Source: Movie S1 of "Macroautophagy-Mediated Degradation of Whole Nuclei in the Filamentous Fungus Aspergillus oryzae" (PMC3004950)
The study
The authors film living hyphae of the filamentous fungus Aspergillus oryzae, whose cells each hold many nuclei. They use fluorescently tagged organelles to ask whether and how autophagy acts on the contents of basal cells, the older cells behind the growing tips.

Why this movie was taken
It is a time-lapse of a nucleus and an autophagosomal structure in a strain with working autophagy (HREA), from the set of 2-day-old cultures. Red is the histone H2B-mDsRed, a nuclear marker. Green is EGFP-AoAtg8, which labels autophagosomal structures; the caption says green also indicates the vacuolar lumen. One panel shows both channels superimposed, so overlapping red and green look yellow or orange. Spinning-disk confocal imaging. There are 12 frames, with a printed clock running from 0:00:00 to 0:11:02 (h:min:s), so about 1 min apart on average. No scale bar is visible in the frames shown.

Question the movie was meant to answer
What happens over time to the red nuclear marker and the green marker, and where in the hypha is each found?

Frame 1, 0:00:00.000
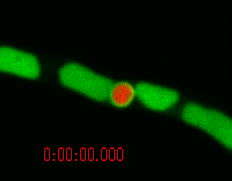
This hypha of *A. oryzae* is a tube of multinucleate cells, and this stretch is probably an older basal one, since large vacuoles fill most of its width. Fungal vacuoles are acidic, protease-rich compartments that store nutrients and degrade cell contents. In macroautophagy, as known from yeast and other fungi, lipid-anchored Atg8 helps a cup-shaped membrane expand and close around cargo; the outer membrane of the autophagosome then fuses with the vacuole and releases its contents for digestion. Atg8 trapped on the inner membrane is delivered too, and EGFP resists proteolysis, so the EGFP filling these vacuole lumens suggests that earlier autophagy has already delivered material there. The experiment asks whether this pathway can take a cargo as large as a whole nucleus.

At the start, one nucleus sits between two vacuoles, its H2B-mDsRed still compact and confined, so its chromatin has not dispersed. EGFP-AoAtg8 forms a rim around it, continuous in this optical plane, as expected if an autophagosomal membrane has enclosed the nucleus. One plane cannot show whether the membrane is fully sealed. No H2B signal is evident in the neighbouring vacuoles, so delivery of this nucleus has probably not begun, although the rim already lies against or very near both.

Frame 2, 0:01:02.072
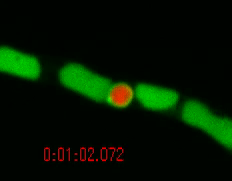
The enclosed nucleus has shifted slightly toward one of its two neighbouring vacuoles and now presses against it, while a clear cytoplasmic gap separates it from the other. This makes the nearer vacuole the likelier fusion partner, though one small shift could also be passive, since vacuoles in this hypha are themselves changing shape.

A bright spot of EGFP-AoAtg8 has appeared on the rim beside that vacuole. It may be a local concentration of Atg8-bearing membrane, such as a fold or the site where the autophagosome closed, or a small separate autophagic structure. Overlap of rim and vacuolar signal could also brighten this spot, so it is not proof of docking or fusion.

H2B-mDsRed remains compact inside a still continuous rim, and none is evident in either vacuole. The nuclear contents have therefore not been visibly released: the system still appears to be at the stage before delivery.

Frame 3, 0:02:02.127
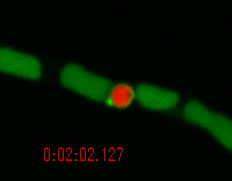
The nucleus is still enclosed and undelivered: H2B-mDsRed stays compact, with none evident in either vacuole. A small area with less H2B now shows near its edge, perhaps the histone-poor nucleolus coming into the optical plane rather than chromatin breaking down.

The bright EGFP-AoAtg8 spot has become a distinct dot outside the rim, in the corner between nucleus and vacuole. It has gone from about one and a half times to more than twice as bright as the vacuolar lumen, so simple overlap of rim and vacuolar signal no longer explains it, and Atg8-bearing membrane has probably gathered there. It is probably a separate Atg8-bearing structure or a bulge of the enclosing membrane; whether it takes part in fusion is unknown.

The gap to the other vacuole has narrowed while one has opened on the dot's side, so my earlier choice of likelier fusion partner is weakened; the movement looks more like jostling than docking. The vacuoles and rim look dimmer together, but each picture appears to be scaled to its brightest structure, now the dot, and the rim keeps the same brightness relative to the vacuoles. The apparent dimming is therefore no evidence that vacuoles lost EGFP or that the enclosing membrane came apart.

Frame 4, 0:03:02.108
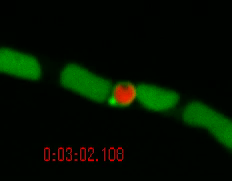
The nucleus remains enclosed and undelivered, but it has probably turned: the H2B-poor area that lay at the edge facing one vacuole is now a deeper notch on the side toward the hyphal wall. The EGFP-AoAtg8 rim arches over the notch, so the nucleus still seems to fill the enclosure there with material poor in histone. That favours a peripheral nucleolus over loss of chromatin, though a change of focal plane or early local breakdown could look similar.

The Atg8-bearing dot moved along with the nucleus but kept its position in the corner, and weaker EGFP now runs from it beneath the nucleus. The dot is therefore probably attached to the enclosing membrane, while the nucleus may be rotating inside it.

The rim now nearly touches the vacuole on the side away from the dot, yet no H2B has entered that lumen, so contact is not evidence of fusion. The dot is still more than twice as bright as the lumen, while rim and vacuoles have changed little relative to each other, so neither Atg8 on the enclosure nor EGFP in the vacuoles shows a real loss or gain.

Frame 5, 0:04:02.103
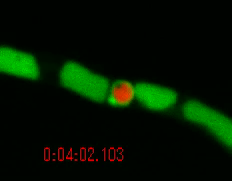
The nucleus is still held in its own compartment, and delivery has not visibly begun. The H2B-poor pocket now lies between the hyphal wall and the vacuole on the dot's side, so the nucleus has probably turned again, although a shift in focal plane could contribute. The EGFP-AoAtg8 rim still curves around the outside of this pocket, which is low in EGFP as well as H2B. Had the enclosure opened broadly into a vacuole, EGFP-rich lumen should have entered there, so the pocket is more likely nucleolus or other unlabelled material inside the enclosure.

The Atg8-bearing dot keeps its corner position and looks broader and joined to the rim, supporting attachment while the nucleus moves inside. A thin dark gap still separates the rim from the dot-side vacuole.

The dot has fallen from more than twice to about one and two-thirds times the brightness of the lumen, so its Atg8-bearing membrane may be spreading along the enclosure or tilting out of the plane. Because each picture is scaled to its brightest structure, the matching rise of EGFP in every vacuole, including distant ones, is not new delivery.

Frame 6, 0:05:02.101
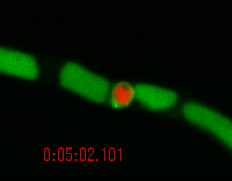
The enclosed nucleus keeps turning or deforming without being delivered. Its H2B-poor pocket has swung along the hyphal wall, from the side of the dot-side vacuole toward the other one, while the Atg8-bearing dot has slipped slightly the opposite way, further beneath the nucleus. Rigid turning of the whole structure would carry both in the same direction, so the nucleus probably moves partly independently of its enclosing membrane, though changing focal plane could mimic some of this. The pocket is no larger, which still fits nucleolus better than spreading chromatin loss.

The EGFP-AoAtg8 rim persists, including faintly over the pocket. The dot is now smaller, with weaker EGFP running from it up the nucleus's flank, perhaps a fold of membrane seen at a new angle or membrane spreading out.

The dark gap to the dot-side vacuole has widened slightly, while the rim stays against the other. No H2B is evident in either lumen, so roughly two minutes of close apposition has not produced visible mixing of contents.

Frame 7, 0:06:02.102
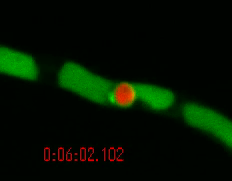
Both neighbouring vacuoles have moved up against the enclosed nucleus, but its contents are still held apart from theirs. The vacuole away from the dot has shifted toward it, and a lobe along the hyphal wall now meets its flank. On the other side, the dark gap has largely filled with weak EGFP as the dot-side vacuole spreads toward it. Flexible vacuoles probably deform around the rigid cargo in this narrow tube. Fusion could also be starting, but H2B-mDsRed keeps a sharp edge and none is evident in either lumen.

The H2B-poor pocket has shrunk to a dimmer patch within a smooth, oval nucleus. This reversal argues against progressive chromatin loss and fits a nucleolus turning partly out of the optical plane.

The Atg8-bearing dot has moved back up between nucleus and vacuole, so its slip beneath the nucleus was not sustained. The rim is strongest where it meets the opposite vacuole, although overlapping vacuolar EGFP may contribute there.

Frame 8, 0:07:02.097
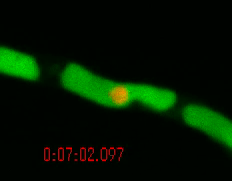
The nucleus has probably just been delivered: within a minute, after six minutes of being held apart, the enclosing membrane appears to have fused with the vacuole. Luminal EGFP now surrounds the H2B-mDsRed body and joins the two neighbouring vacuoles into what looks like one compartment. The enclosure may have fused with both, or the vacuoles may have merged around it. The body has also moved by about a third of its width toward the dot-side vacuole, as it could if it is no longer held between two membranes.

The distinct EGFP-AoAtg8 rim and dot are gone, as expected if the outer membrane joined the vacuole. Bright lumen could hide an Atg8-bearing inner membrane, but not the dot, which was nearly twice as bright as the lumen a minute ago, so it has dispersed or left this plane. EGFP over the nuclear body has jumped from under half the luminal level to almost equal to it. Vacuolar EGFP may already be entering the body, or lumen above and below may contribute.

The nuclear body is smaller and rounder, its area down by nearly a third, and its H2B-poor patch is no longer distinct. A turn or a change of focal plane could do this as well as early breakdown. H2B stays compact and has not spread through the lumen, so delivery precedes visible dispersal of chromatin.

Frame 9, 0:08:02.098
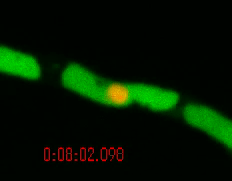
The delivered nucleus stays in the vacuole as a rounded body, so a minute of exposure to the lumen has not visibly dispersed its chromatin. Luminal EGFP still surrounds it and still joins the former neighbours on both sides. This persistence supports fusion over a brief overlap of separate compartments. The body has drifted a little further toward the dot-side end of the merged vacuole, as a loose body in the lumen could.

H2B-mDsRed now fills an evenly round profile close to the size it had just before delivery, so the smaller size I read as possible early breakdown was more likely a change in focal plane or orientation. EGFP over the body still matches the level in the lumen. A free protein as small as EGFP could pass through nuclear pores once the inner autophagosomal membrane has opened, so that membrane may already be leaky while histone stays bound to chromatin, although lumen above and below could still account for the overlap. No H2B is clearly evident in the surrounding lumen.

The vacuole has pulled away from the hyphal wall beside the nucleus, leaving a weak-EGFP indentation there. Cytoplasm or an unlabelled organelle probably presses in, showing that the merged vacuole is still remodelling while its cargo holds together.

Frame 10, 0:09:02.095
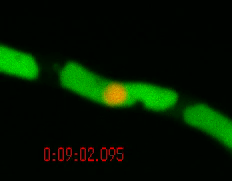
The delivered nucleus appears to be swelling or loosening inside the vacuole rather than simply holding its shape. Its H2B-mDsRed profile has grown by about a quarter in area for a second successive minute and is now slightly larger than just before delivery. Distant vacuoles kept the same outline, so a general focus change is a weaker explanation, although the nucleus itself could have moved deeper or shallower. Probably the chromatin is decondensing, or histone is spreading within a remaining envelope or autophagosomal inner membrane as vacuolar hydrolases get in. In budding yeast the vacuolar phospholipase Atg15 lyses this inner membrane (PMC10453639), and *A. oryzae* lacking its counterpart accumulates membrane-wrapped whole nuclei in its vacuoles (PMC11335778).

The body's edge is still fairly sharp, but a trace of H2B now probably tints the lumen to both ends, close to the noise yet about three times the level in the vacuoles beyond the gaps. It amounts to only about a twentieth of the body's signal in this plane, so confinement is starting to fail while nearly all the histone stays in place.

Luminal EGFP stays continuous on both sides of the nucleus, which keeps drifting toward the dot-side end. The indentation beside the nucleus has largely filled with EGFP, while a notch at the opposite wall has sharpened, so the vacuole is still reshaping, probably around cytoplasm or an unlabelled organelle.

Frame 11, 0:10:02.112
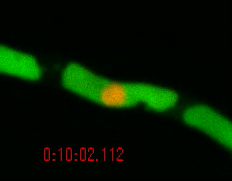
The nucleus is leaking histone marker into the vacuole. An H2B-mDsRed haze now fills the merged lumen evenly to both ends, several times stronger than in the vacuoles beyond the cytoplasmic gaps. That fits release into one compartment, not a general rise in background or blur around the body, which would fade with distance. Summed over this plane, the haze is roughly a quarter of the signal left in the body, up from about a twentieth a minute ago, so release is speeding up. Hydrolases have probably breached the remaining inner autophagosomal membrane or nuclear envelope, and soluble H2B-mDsRed, or mDsRed cut from it, diffuses quickly through the lumen. DsRed-type proteins resist proteolysis, so the tag could stay visible after chromatin is digested.

Most H2B in this plane remains in the rounded body, which has again drifted slightly toward the dot-side end. Its profile widened further, by about an eighth in area, and its edge has softened. This fits chromatin that continues to loosen as its marker escapes. The wall-side notch is shallower, so the vacuole is still remodelling around its cargo.

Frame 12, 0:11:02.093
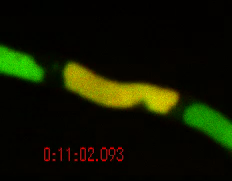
The nucleus has lost its last confinement and emptied into the vacuole. Within this minute the compact H2B-mDsRed body disappeared, and its marker now fills the merged lumen almost evenly from end to end. The vacuoles beyond both cytoplasmic gaps carry only a weak signal, roughly a seventh to a quarter of that in the merged lumen, so this is release into one sealed compartment. The display is now stretched to a marker diluted through a much larger volume, so their weak signal, which earlier frames hinted at, is not newly arrived histone. The even filling also confirms that the two former neighbours share a lumen.

Histone normally stays bound to DNA, so such even spreading means the marker is now soluble: probably proteases cut mDsRed from H2B, or chromatin was dismantled. Protein diffuses this distance in seconds, so release was limited by the opening of the inner autophagosomal membrane and nuclear envelope or by freeing the marker from chromatin. The traces in the lumen from about two minutes after apparent fusion, the stronger haze a minute ago and now complete loss of the body describe an accelerating release, ending about four minutes after fusion, rather than one sudden burst. The swelling of the body during those minutes fits chromatin loosening before its marker escaped. The DNA's fate is not visible here.

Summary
In this *A. oryzae* hypha, macroautophagy appears to have delivered a whole nucleus to a vacuole for breakdown. At 0:00 an EGFP-AoAtg8 rim already enclosed the nucleus between two vacuoles, so capture itself was not filmed. Until about 6:02 the H2B-mDsRed stayed compact while the nucleus jostled and probably turned inside its enclosure, with an Atg8-bearing dot nearby from 1:02. By 7:02 the rim and dot were no longer distinct and EGFP-filled lumen surrounded the nucleus, joining the two neighbours. The autophagosome's outer membrane had probably fused with the vacuole.

The nuclear body then persisted for at least three minutes, drifting along the lumen and swelling from 7:02 to 10:02. H2B began to leak probably by 9:02 and clearly by 10:02, when the haze in the lumen held roughly a quarter as much signal as the body in this plane. By 11:02 the body was gone and its marker filled the merged lumen almost evenly. Remaining membranes had probably been breached and the tag made soluble by proteolysis or chromatin disassembly. In other fungi, such vacuolar digestion recycles nutrients; recycling was not visible here.

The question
The movie answers clearly where the markers go. H2B-mDsRed is confined to one nucleus between two vacuoles from 0:00 to 6:02, lies mostly in a compact body within apparently continuous lumen from 7:02 to 10:02, with a growing haze around it at the end, and fills that vacuole at 11:02. EGFP-AoAtg8 rims the nucleus until 6:02, with an adjacent dot from 1:02 to 6:02; EGFP fills the vacuolar lumens throughout. By 11:02 both signals share the merged vacuole, while the vacuoles beyond the gaps show far less H2B signal. Each picture appears to be scaled to its own brightest structure, so positions and ratios can be read but absolute gain or loss of either marker cannot.

It answers only partly how this happens. The fusion moment, DNA digestion and dependence on autophagy genes are not shown, and this is one nucleus in an apparently single optical plane. Other work in *A. oryzae* found that loss of the *atg1*, *atg8* or *ypt7* counterpart greatly reduces H2B breakdown under starvation (PMC11335778). The stretch's basal position cannot be verified from these frames.

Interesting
1. Release was graded and accelerating. No H2B was detectable in the lumen at apparent fusion; about a twentieth of the body's signal lay there two minutes later, about a quarter after three, and the body was gone after four. Inner autophagosomal membrane and nuclear envelope may yield slowly, or the tag may escape only as chromatin loosens. The order is fairly certain, the fractions are rough and the cause is not known. Faster imaging at fixed display with envelope, nucleoplasmic and DNA markers, in protease mutants or in the mutant lacking the Atg15 lipase, which accumulates wrapped nuclei in vacuoles (PMC11335778), would test this.

2. The two neighbouring vacuoles became one compartment as the nucleus was delivered. A large autophagosome may bridge vacuoles, or the two may merge independently; they might also have been connected out of plane beforehand. A shared lumen at the end is nearly certain, cargo-driven merging speculative. A vacuolar membrane marker in three dimensions, plus photobleaching before and after delivery, would distinguish these.

3. An H2B-poor pocket changed position around the enclosed nucleus, partly independently of the Atg8-bearing dot. The nucleus may rotate within its enclosure with its nucleolus intact, though focus changes could mimic this. I am moderately confident. Nucleolar and envelope markers with rapid z-stacks would test it, and would show whether the nucleolus is delivered too.

